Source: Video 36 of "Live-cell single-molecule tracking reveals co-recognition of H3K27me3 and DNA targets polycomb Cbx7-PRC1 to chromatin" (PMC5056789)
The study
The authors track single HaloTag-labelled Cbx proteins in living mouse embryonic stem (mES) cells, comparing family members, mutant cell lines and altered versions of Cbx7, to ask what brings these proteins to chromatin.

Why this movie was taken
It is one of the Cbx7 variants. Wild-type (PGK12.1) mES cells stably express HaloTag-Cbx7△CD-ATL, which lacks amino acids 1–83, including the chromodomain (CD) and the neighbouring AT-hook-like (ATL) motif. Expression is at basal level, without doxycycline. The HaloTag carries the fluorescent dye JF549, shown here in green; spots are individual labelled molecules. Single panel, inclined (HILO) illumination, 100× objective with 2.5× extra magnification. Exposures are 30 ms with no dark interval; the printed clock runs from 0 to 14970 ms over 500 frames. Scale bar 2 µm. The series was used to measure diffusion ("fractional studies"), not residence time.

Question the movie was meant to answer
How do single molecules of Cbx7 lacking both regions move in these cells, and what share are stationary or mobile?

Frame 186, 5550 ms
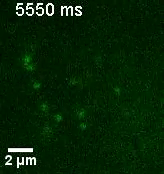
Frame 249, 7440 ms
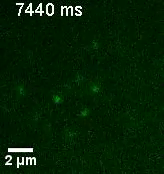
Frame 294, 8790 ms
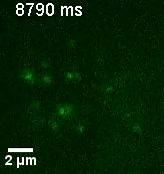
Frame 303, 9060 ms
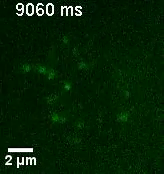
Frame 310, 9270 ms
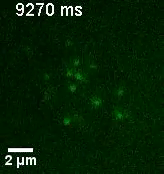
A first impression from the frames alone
A slow traveller stays in focus at steady brightness for about 3.8 s while moving about 2 µm sideways. Seen: the molecule was followed in every exposure from 5250 to 9090 ms. It moved about 2 µm laterally and kept even brightness until it dimmed at about 9000 ms. Its spread of about 0.16 µm² in 300 ms and 1.0 µm² in 1.2 s gives an effective lateral diffusion coefficient of roughly 0.13–0.2 µm²/s. Established: the focal layer in this kind of imaging is thin, about 1 µm. Inference: with that assumed depth, an isotropic 3D diffuser at this rate would rarely stay in focus this long, so the motion may be flattened. It could run along a surface (nuclear envelope, nucleolar rim, a chromatin territory face) or ride on locally mobile chromatin. Picking the longest track favours such survivors, so chance is not excluded. The notes describe slow motion but do not discuss why it stayed in focus.

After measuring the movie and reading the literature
One slow molecule stayed visible unusually long
One labelled spot moved about 2 µm sideways over 3.9 seconds without leaving focus, the only such long and mobile track among 43 long tracks in six movies; whether its motion was flattened could not be tested, and a lucky survivor of the paper's known slow-moving class is the simplest explanation.

The test that would decide the first reader's idea, the molecule's axial position, cannot be run on these 2D movies, and the focal depth is not measured. So flattened motion is neither shown nor excluded.

What is seen holds. In this movie of Cbx7 lacking its chromodomain and AT-hook-like motif, one spot is detected in 129 of 129 frames (3.9 s), moves 1.9 µm net and spans 2.5 µm, with D about 0.13 µm²/s, or about 0.085 if the pixel is 64 rather than 80 nm. One later frame, 245, has a competing spot within 6 px and was not viewed singly. Brightness is even in the middle but low at the start and end.

Its duration is unusual: of 43 tracks of 80 or more frames in six movies, it alone has D15 above 0.03 µm²/s. Shorter, equally or more mobile tracks exist in this movie and Video 25. Mobility changes along the track, 0.23, 0.05 then 0.14 µm²/s, beyond 5000 constant-D simulations, though compression noise was not modelled.

Survival estimates cut both ways. For 25 slow tracks here at D = 0.13, about 0.02, 0.6, 2 or 4 should reach 129 frames at depths of 0.7, 1.0, 1.25 or 1.5 µm; at D = 0.2, closer to their median of 0.181, about 0, 0.1, 0.6 or 1.7. Applied to all 93 slow tracks, 1.5 µm predicts too many before bleaching (6–16 against 1). The observed length tail predicts only 0.001–0.036 in this movie. Chance is therefore plausible near 1.0–1.25 µm and unlikely at the 0.7 µm used in Spot-On simulations.

The lateral path is isotropic and no longer than chance would make it (p = 0.42), but a sheet seen face on would look the same. A second trail in the field is line-like, 0.60 by 0.08 µm, possibly several molecules. Its x displacements correlate negatively with the traveller's at longer lags (−0.36, −0.62), which I cannot explain.

The paper already reports this variant's intermediate class, 46% at 0.35 µm²/s, assumes isotropic motion and notes that slow molecules stay visible longer. Fig. 7–figure supplement 1 and Supplementary file 2, both on residence time, were not opened. The selection effect is described in PMC5809147, and slow compact exploration in PMC10575952.

Most likely (about 50%) this is a selected survivor of the known slow class; flattened or carrier motion is about 30%. What is new is one long, unevenly mobile track, not a mechanism.

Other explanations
(a) Flattened motion on a nuclear surface or structure, or a carrier such as a vesicle or tubule: about 30%, untested. FOR: the outlier duration (1 of 43); superlinear MSD at long lags (p = 0.03); survival figures unfavourable to isotropic motion at 0.7 µm; a second trail in the field (x 94–143, y 86–96, right of the main spot cloud) is line-like, SD 0.60 by 0.08 µm in frames 170–235. AGAINST: that trail came from a loose linker and may be several molecules; the traveller follows no visible line; an elongation test cannot see a sheet lying face on. No lamina, nucleolus, membrane or z marker. 
(b) Chromatin-bound on mobile chromatin: about 7%. AGAINST: the nine longest H2A tracks (124–327 frames) have D5 at most 0.021 µm²/s and rms range 0.09–0.14 µm, against 0.130 and 0.71. The slow middle stretch may include binding. 
(c) Identity swap: about 10%; frame 245 is the only close approach after the start and was not viewed by eye. 
(d) Drift: about 3%. Displacements against the other trail have x correlation 0.01, −0.36 and −0.62 at lags 1, 5 and 15, and y 0.01, −0.04, 0.17. The negative x values are not common drift, but they are unexplained and come from few independent intervals. Independent registration was not done.

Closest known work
Nearest opened: PMC5809147 (Spot-On; passages): slow or immobile molecules stay in focus until they bleach and 2D tracking favours them; 0.7 µm axial detection and an absorbing slab. Same selection effect, general rather than this protein. 
PMC5056789 (source; opened in passages): same variant, class and D range; no treatment of individual long tracks or z in what I read. 
PMC10575952 (p53/CTCF and chromatin density; passages): factors alternate fast diffusion with slow compact exploration; cites guided exploration for Cbx2. Its anisotropy is of turning angles, not z versus xy. 
Abstracts only: PMC4095940 (local and global explorers), PMC5970213 (PcG dynamics with H3.3K27M). 
Left as new: one unusually long, unevenly mobile track of this variant; no new mechanism is shown.

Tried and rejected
Splices or duplicates: none. Saturation: none. Elongated path as proof of a surface: p = 0.42. Chance chaining of unrelated spots: gap-free, 2 of 129 frames with a competitor within 6 px. Chromatin carriage: far more mobile than the long H2A tracks in Video 1. Common drift: no positive x correlation with the other trail. Reading z from spot width: too noisy (about 1.8–2.8 px after the start). Comparing constructs: not attempted, one movie each.

